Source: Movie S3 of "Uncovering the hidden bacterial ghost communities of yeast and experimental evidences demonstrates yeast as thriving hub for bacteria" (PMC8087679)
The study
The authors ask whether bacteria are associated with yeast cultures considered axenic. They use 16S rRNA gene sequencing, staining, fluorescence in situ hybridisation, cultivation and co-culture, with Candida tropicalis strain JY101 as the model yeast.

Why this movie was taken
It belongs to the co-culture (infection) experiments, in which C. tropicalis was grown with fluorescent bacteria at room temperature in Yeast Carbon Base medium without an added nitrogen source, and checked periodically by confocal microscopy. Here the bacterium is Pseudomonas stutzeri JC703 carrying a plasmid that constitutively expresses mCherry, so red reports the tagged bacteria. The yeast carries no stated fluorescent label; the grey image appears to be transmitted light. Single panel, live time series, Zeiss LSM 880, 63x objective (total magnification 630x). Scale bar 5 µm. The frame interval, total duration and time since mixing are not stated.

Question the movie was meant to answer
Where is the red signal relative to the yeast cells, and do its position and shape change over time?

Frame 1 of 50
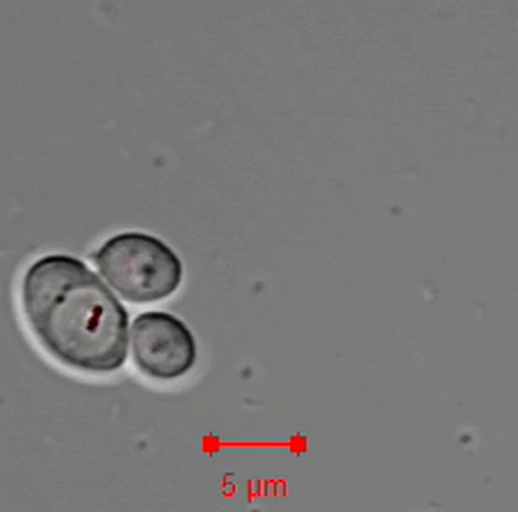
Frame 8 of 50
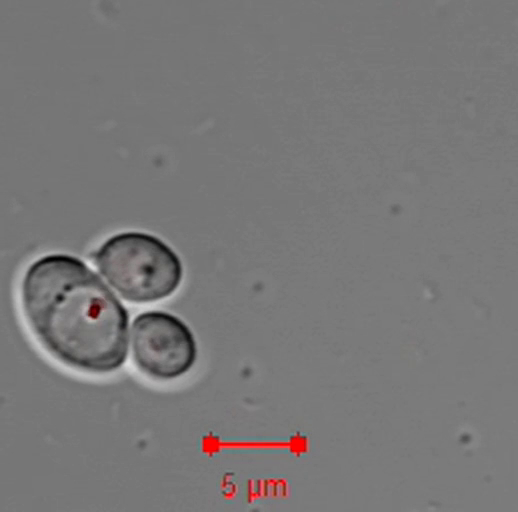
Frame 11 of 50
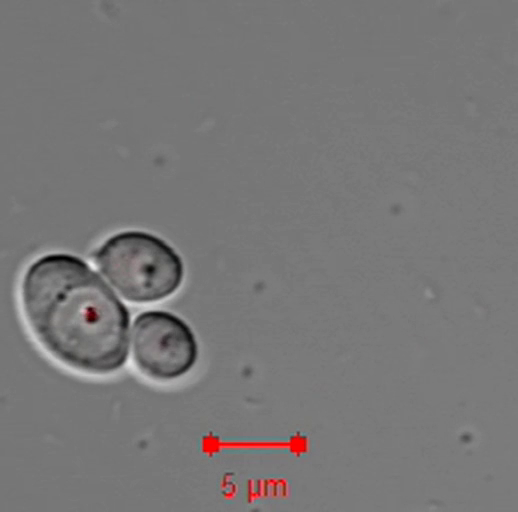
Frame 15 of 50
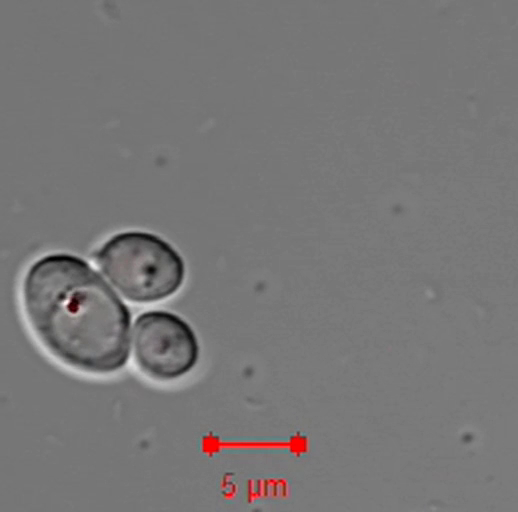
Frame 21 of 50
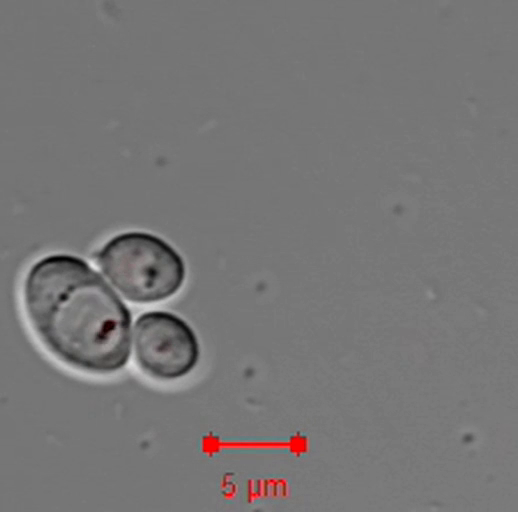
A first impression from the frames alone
One mCherry-positive, two-lobed rod moves freely but stays within the vacuole outline of a walled yeast. Seen: the labelled, dense body visits several margins of the pale compartment (beside the cytoplasmic granules around frames 13-15, the smallest yeast's side in 19-24 and 48, the side facing the other small yeast in 34-38, the outer side in 50) and mid-vacuole in between. It does not clearly enter the granular cytoplasm, while the yeasts stay in place. Known: yeasts have no recognised phagocytosis and their wall should exclude a bacterium; native 'dancing bodies' (often polyphosphate) can also tumble in yeast vacuoles. Inference: a tagged bacterium inside the vacuole is the best reading because the signal travels with the rod. A native body that is autofluorescent or has taken up mCherry is the main rival. Free tumbling also suggests that no second membrane holds it tightly.

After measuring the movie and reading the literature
Red rod tumbles inside a yeast's vacuole
In one yeast cell in one movie, a red elongated body tumbles inside what looks like the vacuole, but yeast with no added bacteria in the same paper also hold dancing dark bodies, and the test that could tell whether this one is the added bacterium is missing.

The test that would name this body is missing: yeast alone, with dancing bodies, at the same red settings. There is also no z-stack, vacuole dye or electron micrograph of it. What follows concerns one body in one of three yeasts in one movie.

The observation holds. A dark elongated body about 1.7 µm long is detected in 50 of 50 frames, and red travels with it: the centres agree to a median 0.16 µm. It wanders over much of the pale round compartment and reaches its edges, but is not seen to leave. Its spread levels off with time and steps tend to reverse, as for a particle jostled in a closed space. The sampled cytoplasm carries no red. Two caveats apply. The two lobes are clear only in some frames, and red is weak in 7 of 50, including two in which the body is plainly dark.

Identity is open. Against a bacterium, Movie S1 shows tumbling dark bodies in yeast with no tagged bacteria, in all five cells that I measured, though I chose those because they moved. In one of the five the body matches this one in relative size and sometimes splits or looks two-lobed. Weak red also occurs inside both neighbouring yeasts of this movie, on a moving speck in one and diffusely in the other. Fig. 7c, apparently the same trio, shows this as well, with only the rod labelled.

Other measurements favour a bacterium. The body is more elongated and darker than all five S1 bodies, and much redder than anything else here. A dark granule in the neighbour is not red, so dense native bodies are not red by default. The authors report that equally tagged E. coli and Salmonella were not seen inside yeast, and another group saw no such bodies in pure Candida. The control in Fig. 7e is spore-like cells and cannot settle this.

I put a native vacuolar body, red by autofluorescence or uptake, at about 60% and a tagged bacterium at about 28%. Both the vacuole and the cause of the red are inferred.

The paper claims the bacterium inside yeast with this movie; in what I read it does not place it in the vacuole or track it. The nearest opened paper reports fast-moving bodies in Wickerhamomyces vacuoles with electron microscopy, and a red-tagged Serratia inside the yeast. What remains new is the species pair with live movement, in one cell, identity unproven.

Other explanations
1. mCherry-tagged P. stutzeri, live or dead, in the vacuole: about 28%. For: right tag colour, rod size, red moving with it, most elongated and reddest body seen; the paper says same-tag E. coli and Salmonella were not seen inside yeast (not shown for us to check). Against: S1 look-alikes; weak red in 2 of 2 neighbours; no entry event; 7 of 50 frames with little red although a constitutive tag should be steady (a thin optical section could explain this). The control in Fig. 7e is spore-like cells with no dancing body visible, so it does not test the rival.
2. Native bacterium that is autofluorescent or took up mCherry: about 6%. Not separable from 1 here.
3. Bacterium above or below the yeast: about 3%. It never left the compartment outline in 50 frames; no z-stack excludes it.
4. Display or channel artefact: about 3%. Against: the near-static dark granule stays grey and correlation exceeds shifted frames. Raw channels are not available.

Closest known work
Nearest: PMC10311912 (opened, passages). Same: fast-moving bodies in a yeast vacuole with video, and a red-tagged bacterium (DsRed Serratia) localised in yeast, about 1 in 25, while Asaia and E. coli stayed outside. Differs: Wickerhamomyces anomalus; electron micrographs of bodies with a double-membrane envelope. Left as new: only the pair C. tropicalis-P. stutzeri with live movement of a red body, in 1 cell of unproven identity.
PMC8087679 (source, opened): same movie and claim of entry; lacks vacuole placement, tracking and mention of red in neighbours.
PMC8151769 (opened, passages): H. pylori-Candida, low nutrients, video of moving bodies in vacuoles; pure Candida reported without such bodies, which speaks against my favoured reading in that system.
PMC9368807 (opened, passages): H. pylori in C. albicans vacuoles, recognised partly by movement and density.
PMC7350375, PMC8472035, PMC9139145, PMC8004595, PMC4362214 (abstracts only): same kind.
Polyphosphate and autophagy papers (not opened): vacuoles store polyphosphate and receive autophagic cargo. I found no opened paper showing that dancing bodies are polyphosphate, so that identity is inferred.

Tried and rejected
Repeated frames: none. Drift: at most about 3 px. Red as a by-product of dark pixels: not supported, a near-static dark granule is not red. Bleaching: red summed over the big vacuole falls about 13% and the third yeast about 21%, first to last ten frames, with a dip from frame 31. Diffuse red away from the body in the big vacuole: only 0.5-1.8 counts, possibly glow, so the big vacuole itself gives no good evidence of red lumen. My earlier statement that red dims only on defocus was wrong (frames 18, 33). The smallest yeast's step size is unreliable. The outside objects are faint and near-static and may be debris, so their lack of red is weak evidence. Not run: automatic two-lobe counts in S3 and S1, random sampling of S1 yeast, S2 colocalisation. Speed: no frame interval.

